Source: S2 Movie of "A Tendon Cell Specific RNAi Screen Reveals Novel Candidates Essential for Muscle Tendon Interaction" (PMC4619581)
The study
The authors use RNAi driven in tendon cells (stripe-Gal4) to ask which genes matter for how the dorsal longitudinal flight muscles (DLMs) and their tendon cells form junctions in the pupa. One gene followed up is Tango1, an endoplasmic reticulum exit protein known for its role in collagen secretion.

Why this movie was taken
It is live imaging of a tendon-specific tango1 RNAi pupa, filmed through the intact cuticle without dissection; other movies show a control and later time windows. Green is MHC-tau-GFP (muscle, including the DLM myotube); red is membrane RFP driven by stripe-Gal4 (tendon cells). More than one red area is visible; the frames do not name them, and the paper's focus is the dorsal-anterior cluster. Single panel, recorded from about 15 h after puparium formation, one frame every 7 min for about 6 h; clock in h:min. Scale bar 20 µm. A white arrow was added by the authors.

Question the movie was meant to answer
How do the anterior end of the muscle and the tendon cells behave relative to each other over this period when Tango1 is reduced in tendon cells?

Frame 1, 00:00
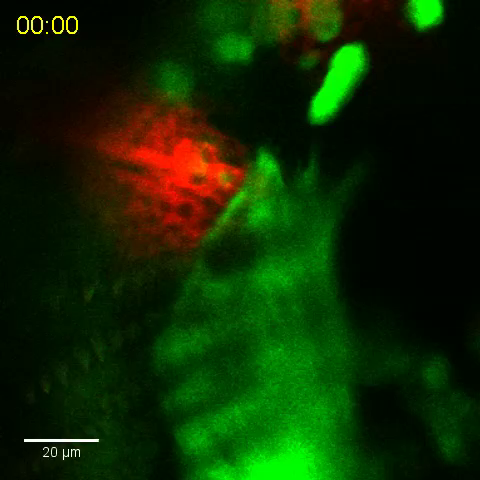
Each dorsal longitudinal flight muscle must anchor to epidermal tendon cells that express Stripe. In normal pupae, the muscle is built on a surviving larval fibre that fuses with myoblasts while its ends send out fine processes toward tendon cells. The tendon cells extend basally to meet them, and integrins on both sides grip a shared extracellular matrix so that the junction can bear tension. Tango1 helps bulky secretory cargo such as collagen leave the ER. Losing it in tendon cells could starve the junction of matrix or adhesion proteins, or simply stress the cells. The movie asks whether muscle and tendon still engage and hold together.

At about 15 h after puparium formation, the two tissues are already apposed. The MHC-tau-GFP myotube lies against the stripe-Gal4 tendon cluster along an oblique border of roughly 25 µm, with slight signal overlap that could be true contact or cells stacked in depth. The muscle's anterior end is still exploratory: one blunt tip hugs the cluster, while thinner projections point into unlabelled space. The tendon cells form a compact sheet around dark, membrane-poor spaces, perhaps nuclei or vacuoles. The separate GFP-bright rod and rounded bodies are probably larval muscle remnants or debris-laden blood cells. One frame cannot show whether the attachment is firm.

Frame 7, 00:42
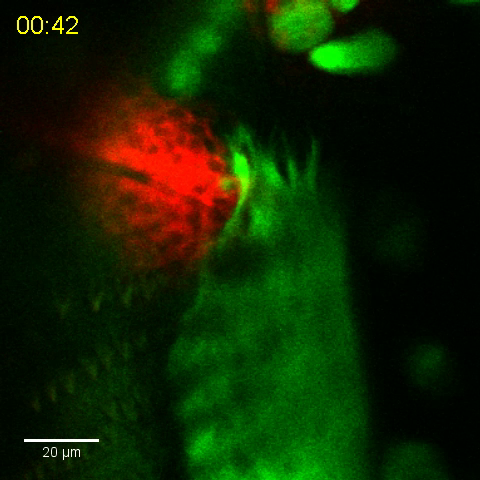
The myotube keeps its hold on the tendon cluster and remodels its anterior end against it. The straight oblique border becomes a curved one as a thin strand of muscle wraps the rounded tendon face, clear from about 00:21. Part of this may be a small focus shift, since tendon texture changes at the same time. No gap opens, so any defect from Tango1 loss has not yet broken the contact.

Away from the cluster, the long outermost projection is lost after about 00:14, while several short, slender processes persist along the muscle's front edge. This fits a tip that keeps probing while retaining useful contacts. Because tau binds microtubules, the fingers probably contain microtubule bundles. A bright spindle appears at the contact only at 00:42, too abruptly to call junction maturation: it could be bundled microtubules or a GFP-laden cell entering the plane.

The separate rod swings round, mostly after 00:28, so it is not firmly anchored, supporting a detached larval remnant.

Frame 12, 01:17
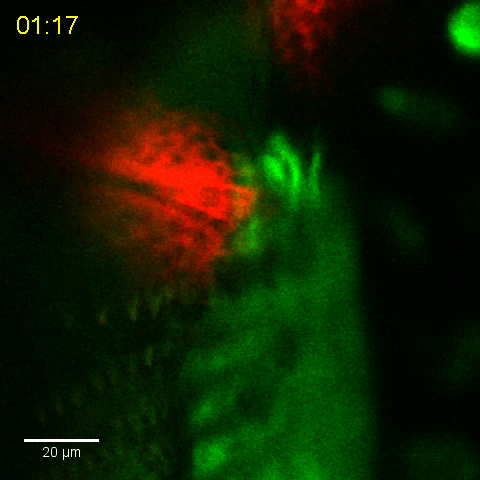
The muscle keeps its contact with the tendon cells, but its GFP mass begins to divide lengthwise. Until 00:42 one continuous sheet runs back from the anterior end. By 01:17 a dim line has opened between a strip along the tendon cluster and a broader part that carries the fingers, while weaker GFP still bridges them. In normal pupae each of the three larval template fibres splits in two during early pupal life (PMC11601212), so this may be template splitting. Two stacked muscles coming apart in this plane would look similar. Either reading fits better than loosening from the tendon, because the strip beside the cluster stays against it.

At that contact, the thin wrapping strand breaks up by about 01:03. A blunt patch about 5 µm wide carries both membrane RFP and muscle GFP from about 00:56, then loses much of its GFP by 01:17, so it is not yet a stable junction. The tendon edge moves less than 2 µm, so interdigitation is possible but stacking in depth is not excluded.

The front's processes peak as a comb of fine fingers around 00:56 to 01:03, then resolve into a few thicker ones, by coalescence or selective retraction. The bright spindle is gone by 00:49. The rod and round bodies drift away, uncovering more of a second Stripe-positive group, so they are loose cells or fragments.

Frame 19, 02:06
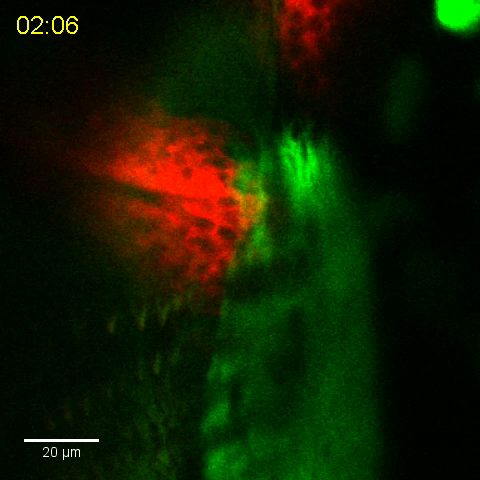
The muscle stays engaged with the tendon cluster while its separate front keeps turning over its processes and edges forward. The few thick fingers split again into a comb of fine ones by 01:38, then gather at 02:06 into a dense brush about 10 µm wide, so their earlier merging was temporary. The whole animal drifts backward by about 2 µm, which hides the growth: relative to the cuticle marks the front gains about 4 µm in this interval. It points past the tendon face, toward the second Stripe-positive group, so it is probing beyond the cells already contacted. Converging microtubule bundles probably make the brush brighter, although focus could contribute.

At the tendon face, the zone carrying both muscle GFP and membrane RFP recovers from about 01:38 and is several times larger by 02:06. The tendon edge itself stays within about 1 µm of its place on the cuticle. The muscle has therefore probably spread onto or between standing tendon cells, rather than being invaded by them; overlap in depth remains possible.

The dim line between this contact and the brush deepens instead of closing, and it runs further back along the muscle, so the two parts are separating lengthwise. The rod tumbles freely.

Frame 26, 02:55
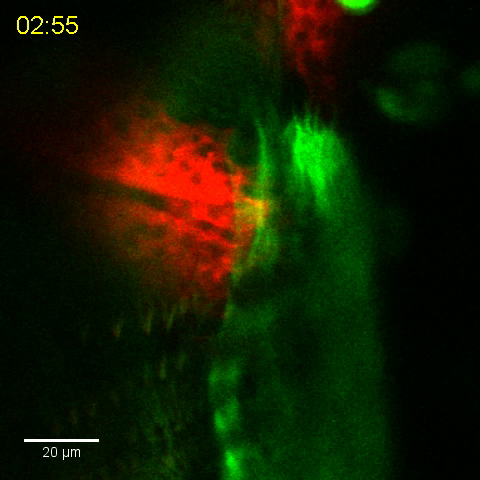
The muscle now meets tendon cells with one part and explores with the other. At the tendon face, the diffuse muscle signal sharpens from about 02:13 into a slender process, roughly 20 µm long by 02:55. Its base passes through the zone carrying both muscle GFP and membrane RFP, while its free end points anteriorly. Microtubules probably bundle along it as it is held at its base. The shared zone enlarges until about 02:27 and remains broader at 02:55 than at 02:06, while the tendon edge does not move. Interdigitation remains plausible and outright detachment does not.

The brush widens slightly, to about 12 µm, and its tips advance about 6 µm relative to the cuticle, toward the faint edge of the second Stripe-positive group. That group holds its position, so the muscle is closing the distance. A dim tail of RFP-positive tendon membrane reaches back from the group toward the brush's outer flank, so some tendon surface lies nearer the muscle than the bright cells do.

The 4–5 µm dim gap between the brush and the contacted strip persists, and behind it the strip narrows into a line of GFP-rich beads. This continues the lengthwise separation seen earlier. Whether Tango1 loss affects its timing cannot be judged here.

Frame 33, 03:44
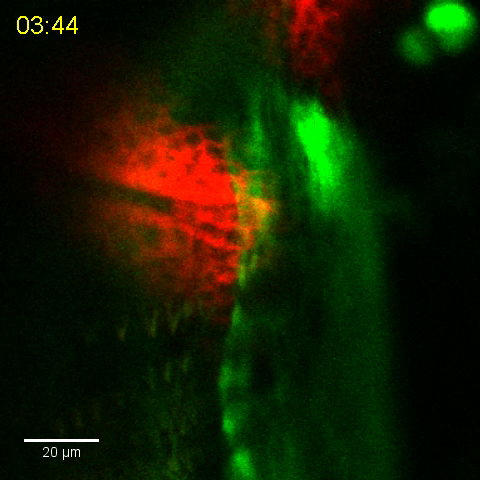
The muscle packs its probing front into one compact bundle and pushes it toward the second Stripe-positive group. The bundle stays about 11 µm wide, but the separate fine processes at its front shorten or merge from about 03:09, and its microtubules probably pack together behind them. Short fingers remain at the tip. The front advances about 5–8 µm while the cuticle marks shift only about 1 µm and the second group stays still, so this is real muscle movement. From about 03:23 its outer shoulder comes within a few micrometres of the group's dim RFP tail. The brighter tendon cells remain about 5 µm or more ahead, and no lasting shared signal shows capture.

At the main cluster, the zone carrying both signals grows by more than half and spreads anteriorly by several micrometres, with RFP-lined membranes around GFP-rich pockets clear from about 03:16. The tendon edge does not advance, so muscle signal is probably filling in among or over standing tendon cells rather than tendon cells pushing into muscle. This supports interdigitation, although depth overlap remains possible. The slender process blurs into weaker parallel strands, so it was not a lasting cable, or it left focus.

The dim gap between this contact and the bundle persists. With reduced Tango1, one muscle part holds its tendon contact while the other still explores.

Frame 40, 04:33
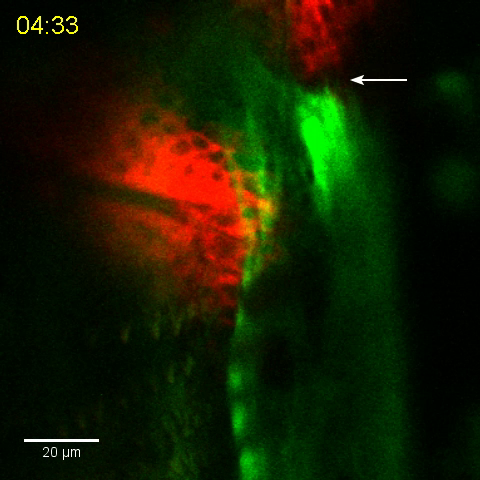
The muscle's probing bundle extends short processes to within about 3 µm of the second Stripe-positive group, without clearly joining it. The bundle is mostly blunt until 04:12. By 04:19 a fine spike reaches about 3 µm further forward while the main tendon contact hardly moves, so this is probably protrusion rather than drift. By 04:33 a few short fingers cap the front, which has gained about 4 µm since 03:44. The outer limit of the second group stays within about 1 µm of its place, although its near end becomes RFP-brighter by 04:33. The muscle is therefore still doing most of the approaching. The authors' arrow, present from 04:05, marks this narrow interface, where the bundle's outer shoulder lies beside dim tendon membrane. No lasting shared signal appears there, so early contact is possible but capture is not shown.

At the main cluster, the shared zone survives and its lattice becomes clearer, with RFP-lined membrane around GFP-rich pockets. Its persistence favours interdigitation over chance stacking, though not load-bearing adhesion.

The dim space beside the bundle now continues backward as a dark cleft, with a thin beaded strand on the main-cluster side and the broad muscle on the other. The two parts are separate over most of the visible length. Tango1 reduction has neither stopped probing nor visibly broken the existing contact.

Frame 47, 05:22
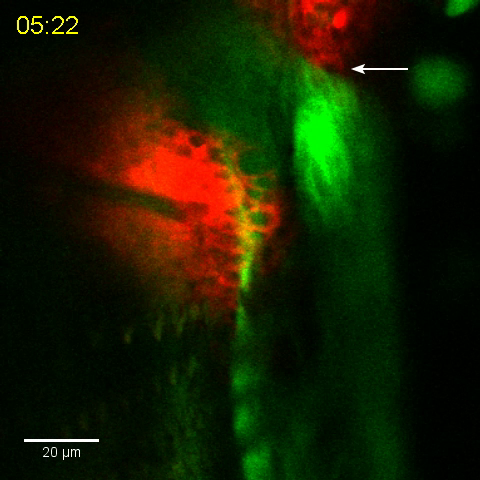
The muscle closes the last gap to the second Stripe-positive group and its end settles against those cells, so probing gives way to apposition. The dark interface narrows by 04:54 and no clear gap remains by about 05:01. Short fingers still stand on the front at 05:08, reaching over the edge of the tendon group. By 05:15 a dimmer muscle cap meets the tendon membrane along a smooth oblique border, and a faint strip carrying both signals lines it through 05:22. The muscle front gains about 7 µm while the main cluster, the cuticle marks and the outer edge of the second group move about 1 µm or less, so this is muscle advance.

The brightest tau signal stays behind the cap in a spindle-shaped core with trailing strands. In other indirect flight muscle work, filopodia decline as integrin gathers at the attachment (PMC6127725), so the muscle may have begun to stabilise here. A focus shift could also soften the tip, and firm adhesion is unproven.

At the main cluster, RFP-lined loops around GFP-containing pockets open and sharpen, supporting interdigitation, while the parallel muscle strands ahead of them fade. The dark cleft between the two muscle parts persists. Reduced Tango1 does not prevent muscle and tendon from meeting.

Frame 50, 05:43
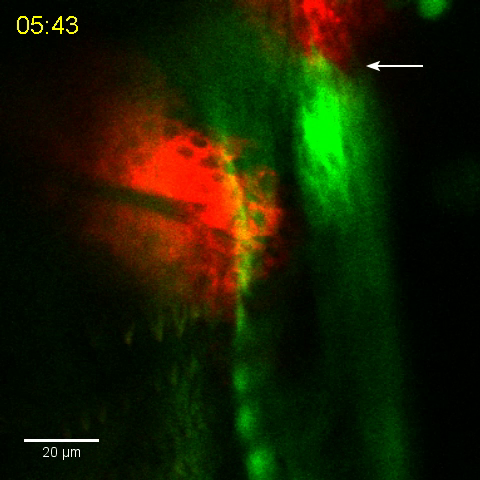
The muscle consolidates its new contact with the second Stripe-positive group, and the border zone they share grows. The faint strip carrying both muscle GFP and membrane RFP becomes a distinct patch at the muscle tip from 05:29 and about doubles in area by 05:43. The tip pushes about 3 µm further along one side of the tendon cells while the cuticle marks stay nearly still. The muscle and tendon membranes are probably starting to interdigitate, although overlap in depth or brighter RFP in these cells could enlarge the patch. No gap opens. Fine processes are visible again, faintly at 05:29 and as a single spike reaching into the tendon group at 05:43, so probing has declined but not ended. Such a process could also be the leading edge of interdigitation.

Behind the tip, the tau-rich core follows the advancing front and tapers toward the contact, and its trailing strands rearrange, so its microtubules are probably still being reorganised.

At the main cluster, the shared border holds and the RFP-lined loops remain clear at 05:43. The dark cleft still separates the two muscle parts. With Tango1 reduced, both contacts survive this interval; their strength under later tension remains untested.

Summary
A flight-muscle myotube builds its anchor by probing with microtubule-rich processes, then stabilising those that meet tendon cells. In normal pupae, integrins and secreted matrix then secure the junction. With Tango1 reduced in tendon cells, MHC-tau-GFP muscle already abuts the main Stripe-positive cluster at 00:00. A zone carrying both muscle and tendon signals forms there from about 00:56, weakens around 01:17, then grows from 01:38 and persists to 05:43 as RFP-lined membranes around GFP-rich pockets. The tendon edge barely moves, so muscle has probably spread among standing tendon cells, although depth overlap remains possible.

From about 01:17 the muscle signal also divides lengthwise into a strip held at this cluster, later a thin beaded strand, and a broad part with a probing front. Combs of fingers form and merge (00:56–01:17), become a dense brush (02:06–02:55), then a compact bundle (by 03:44). This front advances about 20 µm relative to the cuticle between 02:55 and 05:43, toward a second Stripe-positive group. The gap closes at about 05:01, the front smooths by 05:15, and a shared border grows to 05:43. Exploration gives way largely to apposition, and neither contact visibly breaks.

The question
The anterior muscle end grows toward the tendon cells, meets them and stays in contact. At the second group the muscle closes nearly all the distance: the outer edge of those tendon cells stays within 1–2 µm, although a dim tail of tendon membrane lies along the muscle's flank. The arrow, present from 04:05, marks this interface, so it is probably the flight-muscle junction the authors meant. A gap of about 3 µm remains at 04:33, contact forms between 05:01 and 05:15, and a shared border holds to the end. The main cluster stays engaged throughout.

The movie answers the question partly. Initial contact forms and survives under Tango1 reduction, but sharing at the arrowed border is followed for only about half an hour. The authors' control movie shows the same elements: tapering extensions that shorten on the tendon cells, and two myotubes side by side with a dark space between them. Their later knockdown movies, from about 20.5 h, show attached muscle ends and split fibres. None of these shows a gross failure to attach. Small delays, abnormal interdigitation or weak adhesion cannot be judged without matched stages, depth information and tests of tension.

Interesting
1. The dark cleft may be the splitting of a larval template fibre, which normally turns three templates into six DLMs (PMC11601212). It opens from about 01:17 and lengthens backward. The strip and the front could instead be different muscles already stacked at 00:00. Confidence: moderate for lengthwise separation, low for template splitting. Test: depth stacks, or labelling of single fibres.

2. Tau-rich bundles concentrate in the probing front, then remain as a spindle-shaped core behind the cap (05:15–05:43). Microtubules may drive or brace advance and withdraw from the tip once contact forms. Confidence: moderate for the redistribution, low for its function. Test: image actin and microtubule plus ends together, and disrupt microtubules acutely in muscle.

3. RFP-lined loops enclose GFP-rich pockets at the main cluster, clearly from about 03:16. Tendon membrane may wrap muscle processes, enlarging the adhesive surface before tension rises. Similar cell outlines fill the rest of the cluster, where there is little muscle, so muscle lying over ordinary tendon cells could look alike. Confidence: low to moderate. Test: electron microscopy, integrin and matrix staining, and laser cuts to measure recoil, each against control pupae.

